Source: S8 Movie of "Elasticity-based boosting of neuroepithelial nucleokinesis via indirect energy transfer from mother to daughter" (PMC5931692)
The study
Neural progenitor cells in the embryonic mouse cerebral wall are long, thin and densely packed. Their nuclei move towards and away from the apical surface with the cell cycle, and they divide at that surface. The authors use live imaging, mechanical experiments and simulations to ask how the movements of neighbouring cells are coordinated.

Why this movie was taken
It is one of the tests of the mechanical state of the subapical space, the zone within 10 µm of the apical surface. A piece of embryonic day 13 cerebral wall, with no drug treatment, is live stained with FM4-64, which marks cell boundaries (dark in these frames). The single panel is a horizontal optical section viewed en face, 5 µm from the apical surface, and contains cell bodies and the apical processes of other cells. A 365-nm laser pulse is aimed at the centre of the soma of one M-phase cell, the large round cell in the middle. Images were acquired at 1-s intervals; the printed clock runs from -5 to 22 s. Scale bar 10 µm.

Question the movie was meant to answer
Does the targeted cell or its surroundings change in shape or position after the laser pulse, and if so how, and how soon?

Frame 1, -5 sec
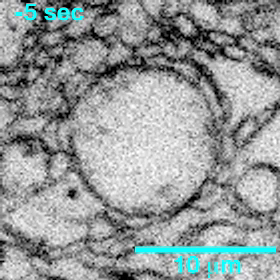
The neural progenitors of the embryonic cerebral wall are stretched between its two surfaces, and each keeps an apical process anchored at the ventricular surface, where its soma returns to divide. Five micrometres below that surface, a dividing soma therefore shares space with the processes of many cells whose nuclei lie deeper. The central cell is in M phase. In other animal cells, mitotic rounding comes from a tense actomyosin cortex working against raised internal osmotic pressure, which lets the cell push its neighbours aside; the same is probably true here.

The cell is nearly circular and about 10 µm across, with FM4-64 confined mainly to its outline and only faint patches inside, as expected for an intact plasma membrane and no nuclear envelope. Thin profiles, probably apical processes, curve around its flank, while others cluster as small, packed cross-sections beside larger somata. This close fit suggests crowding, but shape alone cannot reveal the forces.

The laser pulse, still five seconds away, will test them by damaging the soma. If the cell is holding compressed neighbours back, it should shrink or dent as they move in; if its surroundings pull outward, it should widen; if forces are small or balanced, little should move. For now the cell is intact, providing the baseline.

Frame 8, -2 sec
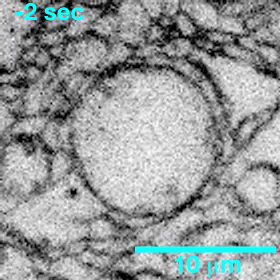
The M-phase cell and its neighbours hold steady before the pulse. The soma keeps its width of about 10 µm and its rounded outline, the thin processes along its flank stay wrapped around it, and the larger somata beside it do not advance or retreat. The boundaries of the finest processes flicker from scan to scan, but without any consistent direction, so they give no evidence of movement.

This stillness means that any forces between the cell and its surroundings are nearly balanced over seconds; it does not mean they are absent. A pressurised cell pushing against squeezed neighbours would look just as quiet as a relaxed one. Nuclear migration and mitosis in these progenitors normally take minutes to hours, so little displacement is expected in three seconds. A consistent shift within seconds of the pulse would therefore stand out from this baseline and point to an effect of the damage.

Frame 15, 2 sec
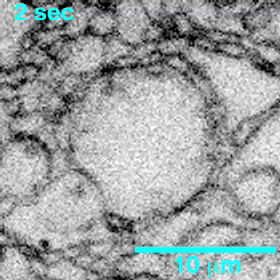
The damaged M-phase cell is losing its ability to hold its neighbours out, and they begin to move in within about a second of the pulse. It is still round as the pulse begins; in the first images that differ, its lower-left border is already straight and its lower-right flank flatter, and by 2 s its outline is angular. The large soma at its lower left changes most: the shared border, previously indented by the mitotic cell, straightens and then bulges into it, and a stained spot inside that soma shifts the same way. The soma beyond the upper-right flank advances about half a micrometre and squeezes the process between them, while over the top the wrapped processes spread into a looser band. The corner beside the lower-left bulge moves slightly outward and the sectional area has not clearly fallen, so this is a local loss of roundness, not collapse.

The reversed curvature suggests that the pressure balance has flipped: the mitotic cell has probably lost osmotic pressure, cortical tension or both, letting compressed neighbours expand elastically. The speed, against the still baseline, favours release of stored stress over migration. Contraction of the injured cell could contribute, and a small focal shift could alter some profiles, but neither readily explains the neighbour's convex bulge.

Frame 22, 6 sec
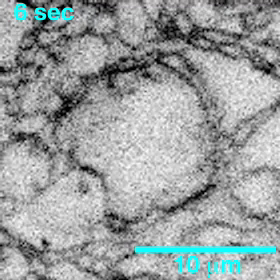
The mitotic cell keeps yielding, but unevenly. The soma at its lower left pushes in further, and by 6 s their shared border is a sharp convex shoulder, so the injured cell no longer resists well on this side. The upper-right soma has now advanced nearly 1 µm, yet the injured cell's own border there has moved only a few tenths of a micrometre; much of the gain comes from squeezing the processes between them. The lower border runs nearly straight. Probably the larger, more squeezed neighbours expand most as the cell's pressure falls, and its remaining cortex still holds part of the round shape.

On the left and upper-left side, the cell's former border has faded, the outermost membrane now lies about 1 µm outside the old outline, and a grey zone steadily replaces clear cytoplasm. The zone's inner edge is faint but moves inward as a slanting front. A neighbouring soma or process bulging in at a slant to the section would look like this. Alternatively, FM4-64 may be entering through damaged membrane and staining internal membranes, since FM dyes do enter wounded cells (PMC4814109), or the injured cell itself may be bulging outward here. The lower-left indentation remains the cleaner evidence for released compression.

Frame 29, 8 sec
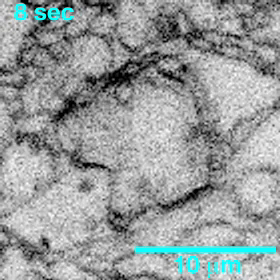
The injured cell keeps giving way, now on several sides. The lower-left soma advances more than another half micrometre, its shoulder sharpening into a corner, while the lower border creeps inward and the large soma beyond the upper-right flank keeps advancing. The upper-left flank, still gently convex at first, flattens to an almost straight line as its middle moves in by about half a micrometre. The M-phase cell is becoming a polygon shaped by its neighbours, as expected if its pressure and cortical tension are failing while theirs persist. The gradual advance could reflect viscous drag or slow fluid loss.

The grey zone on the left has a fairly abrupt edge that has advanced more than 1 µm since 6 s, which fits a slanted neighbour pushing in, although dye spreading behind a front is possible. FM4-64 signal also rises inside the right flank and near the lower-left corner but not in the intact neighbours, so there dye entry and staining of internal membranes is the likelier reading. The clear central column may be only what lies between these zones. The spindle region excludes mitochondria and much of the ER in other mitotic cells (PMC6003134), but nothing here marks spindle or chromosomes.

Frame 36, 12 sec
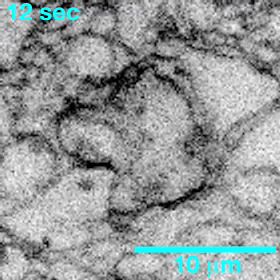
The upper-left flank, already flattened to a straight line, now turns concave. Between about 10 and 12 s the band of processes buckles inward, forming a notch that points into the M-phase cell, and the soma just outside bulges toward it. The upper-right soma advances about another half micrometre, the dark patch on the right flank shifts inward, and the lower-left soma adds up to half a micrometre at its shoulder. So inward movement comes from several sides at once, as expected if compressed neighbours expand while the cortex fails. The notch shows that yielding is uneven: this flank went from convex to straight to concave later than the lower-left border did.

Below the notch, a clear oval lobe, sharply bordered on its outer side, resolves within the grey zone that has been advancing from the left. The zone's leading edge keeps moving inward ahead of the clear interior, so lobe and grey zone are probably one structure: a neighbour's profile slanting in, with its membrane cut obliquely, or part of the injured cell partly pinched off. A small focal shift may have sharpened it. Diffuse greying also spreads through the centre, where dye entry remains likely, and blurs the clear column, weakening the spindle interpretation.

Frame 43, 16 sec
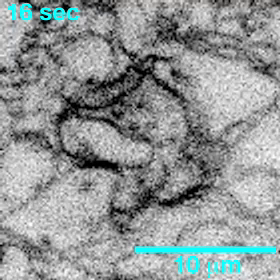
The injured M-phase cell is now being invaded from its left side while its upper-left flank caves in further. The clear part of the lobe lengthens from about 4 to 6.5 µm as it catches up with its leading edge, which itself advances by only about another micrometre; by 16 s a membrane encloses the blunt tip, deep in the former cytoplasm. The lobe's interior clears to nearly the level of the intact neighbours, while the injured cell grows greyer and more speckled. This favours a living neighbour's soma or process expanding in, probably from just above or below the section so that its slanted membrane appears before its interior, over a pinched-off fragment. A large vacuole or bleb remains possible, since the lobe's outer edge follows the injured cell's left margin.

The sharp upper-left notch has smoothed into a broad inward bulge, leaving a thin strip of mitotic cytoplasm between it and the lobe. The upper-right flank moves in by about another half micrometre, but the lower border mostly holds. Neighbours thus seem to fill space where resistance has failed, consistent with release of stored compression, although fluid loss from the injured cell could help draw them in.

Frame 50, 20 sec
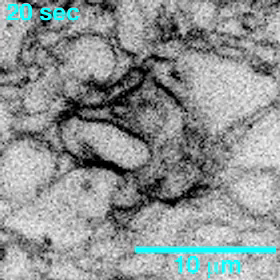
The inward movement is slowing, and the injured M-phase cell and its neighbours seem to be approaching a new balance. The lobe has stopped lengthening at about 6.5 µm. Its tip turns blunter and its upper edge, slightly pinched at 16 s, fills out to a smooth convex line by about 18 s and then holds. It stays clear while the surrounding mitotic cytoplasm remains grey and mottled, which further favours an intact neighbour bulging in, although a large vacuole or bleb is not excluded.

Elsewhere the shifts are small. The upper-left bulge flattens a little as its grey band resolves into a clear profile between two membranes, consistent with a process wrapped there. The lower-left soma gains no clear ground, and the upper-right flank moves by no more than a few tenths of a micrometre.

Fast displacement followed by slowing fits neighbours spending stored elastic compression against viscous drag. Fluid loss from the damaged cell running its course could give a similar slowdown.

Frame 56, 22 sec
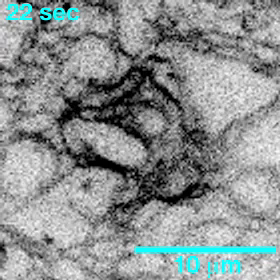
The injured M-phase cell and its neighbours have almost stopped moving: the lobe keeps its length, the upper-left bulge and lower-left soma hold within the scan-to-scan flicker, and the upper-right flank creeps in by no more than about 0.2 µm. The remaining change is inside the damaged cell. A clear round zone about 2 µm wide, only hinted at before, gains contrast as FM4-64 darkens around its upper and left sides, and the cytoplasm toward the lower border also darkens. The dye is probably still staining internal membranes, leaving a vacuole or membrane-poor region clear; a neighbour's tip entering the section is possible. A vacuole here would make that origin for the larger lobe somewhat more plausible.

Overall, the neighbours began moving inward within about a second of injury and slowed by 20 s, with no sustained outward recoil. This supports a compressed subapical space that the intact mitotic cell had been resisting, although shrinkage of the injured cell may have contributed.

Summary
Neural progenitors share the crowded subapical space between dividing somata and the apical processes of cells whose bodies lie deeper. Before the pulse (-5 to -2 s), the M-phase cell was round, about 10 µm across and stationary, so the forces across its border were nearly balanced. Within about a second of the pulse its lower flanks flattened, and by 2 s the lower-left soma was bulging in and the upper-right soma had begun to advance. By 8 s the cell was a polygon shaped by its neighbours. Its upper-left flank flattened from convex to straight by then and turned concave between 10 and 12 s. From before 6 s a faint front advanced inward from the left; behind it a clear lobe resolved by 12 s and reached about 6.5 µm by 16 s, while the remaining cytoplasm took on more FM4-64 signal. Movement slowed by 20 s and had almost stopped by 22 s.

Probably the damaged cell lost osmotic pressure, cortical tension or both, so squeezed neighbours expanded into it against viscous drag. Fluid loss or contraction of the injured cell may have added to this. In a side-view recording from the same study, another ablated M-phase cell grew a protrusion beyond the apical surface, visible by 10 s, so displaced contents may leave that way; this plane cannot show it.

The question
Yes, both changed. The targeted cell began losing its roundness within about a second, and its surroundings moved inward over the next 20 s (compare -5, 2, 8, 16 and 22 s). Its outline changed shape before its sectional area clearly fell: the area was roughly steady until about 6 s, then dropped by about a third, and by about half if the lobe is not part of the cell. The upper-right and lower-left somata each advanced by roughly 2 µm. The upper-right soma's upper and lower edges away from the cell stayed nearly in place, which suggests expansion rather than bulk migration, but its far end lies outside the field. Only the left margin lay clearly outside the original outline, by about 1 µm from 6 s onward, where the lobe later appears.

The movie answers the shape and timing question clearly. It answers the mechanical question partly: the convex, fast advance supports compressed neighbours, but one cell in one plane cannot exclude shrinkage pulling them in, or somata sliding into the section.

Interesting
1. The injured border yielded unevenly: the lower-left side was straight within a second and convex by 2 s, whereas the upper-left flank only flattened by 8 s and caved in at 10–12 s. Remaining cortex may hold locally, or the band of processes may resist bending. The difference is clear, the cause uncertain. Imaging labelled myosin and F-actin during ablation, with and without blebbistatin, would test it.

2. The clear lobe could be an intact neighbour entering from another depth, or a vacuole or bleb of the injured cell. The slanting front that preceded it by several seconds favours an oblique neighbour; its outer edge beyond the old outline fits either. I moderately favour a neighbour, less so since the small clear zone gained contrast at 22 s. Sparse cytoplasmic labelling of neighbours with fast z-stacks would decide.

3. FM4-64 signal rose inside the injured cell's right, lower and central parts from about 6 s, while intact somata changed little. This probably reflects dye entering through torn membrane, although the shrinking cell would also concentrate its membranes and slanted neighbours explain some greying on the left. I am moderately confident. An impermeant dye in the medium would report entry, and varying calcium would test whether resealing ends it.

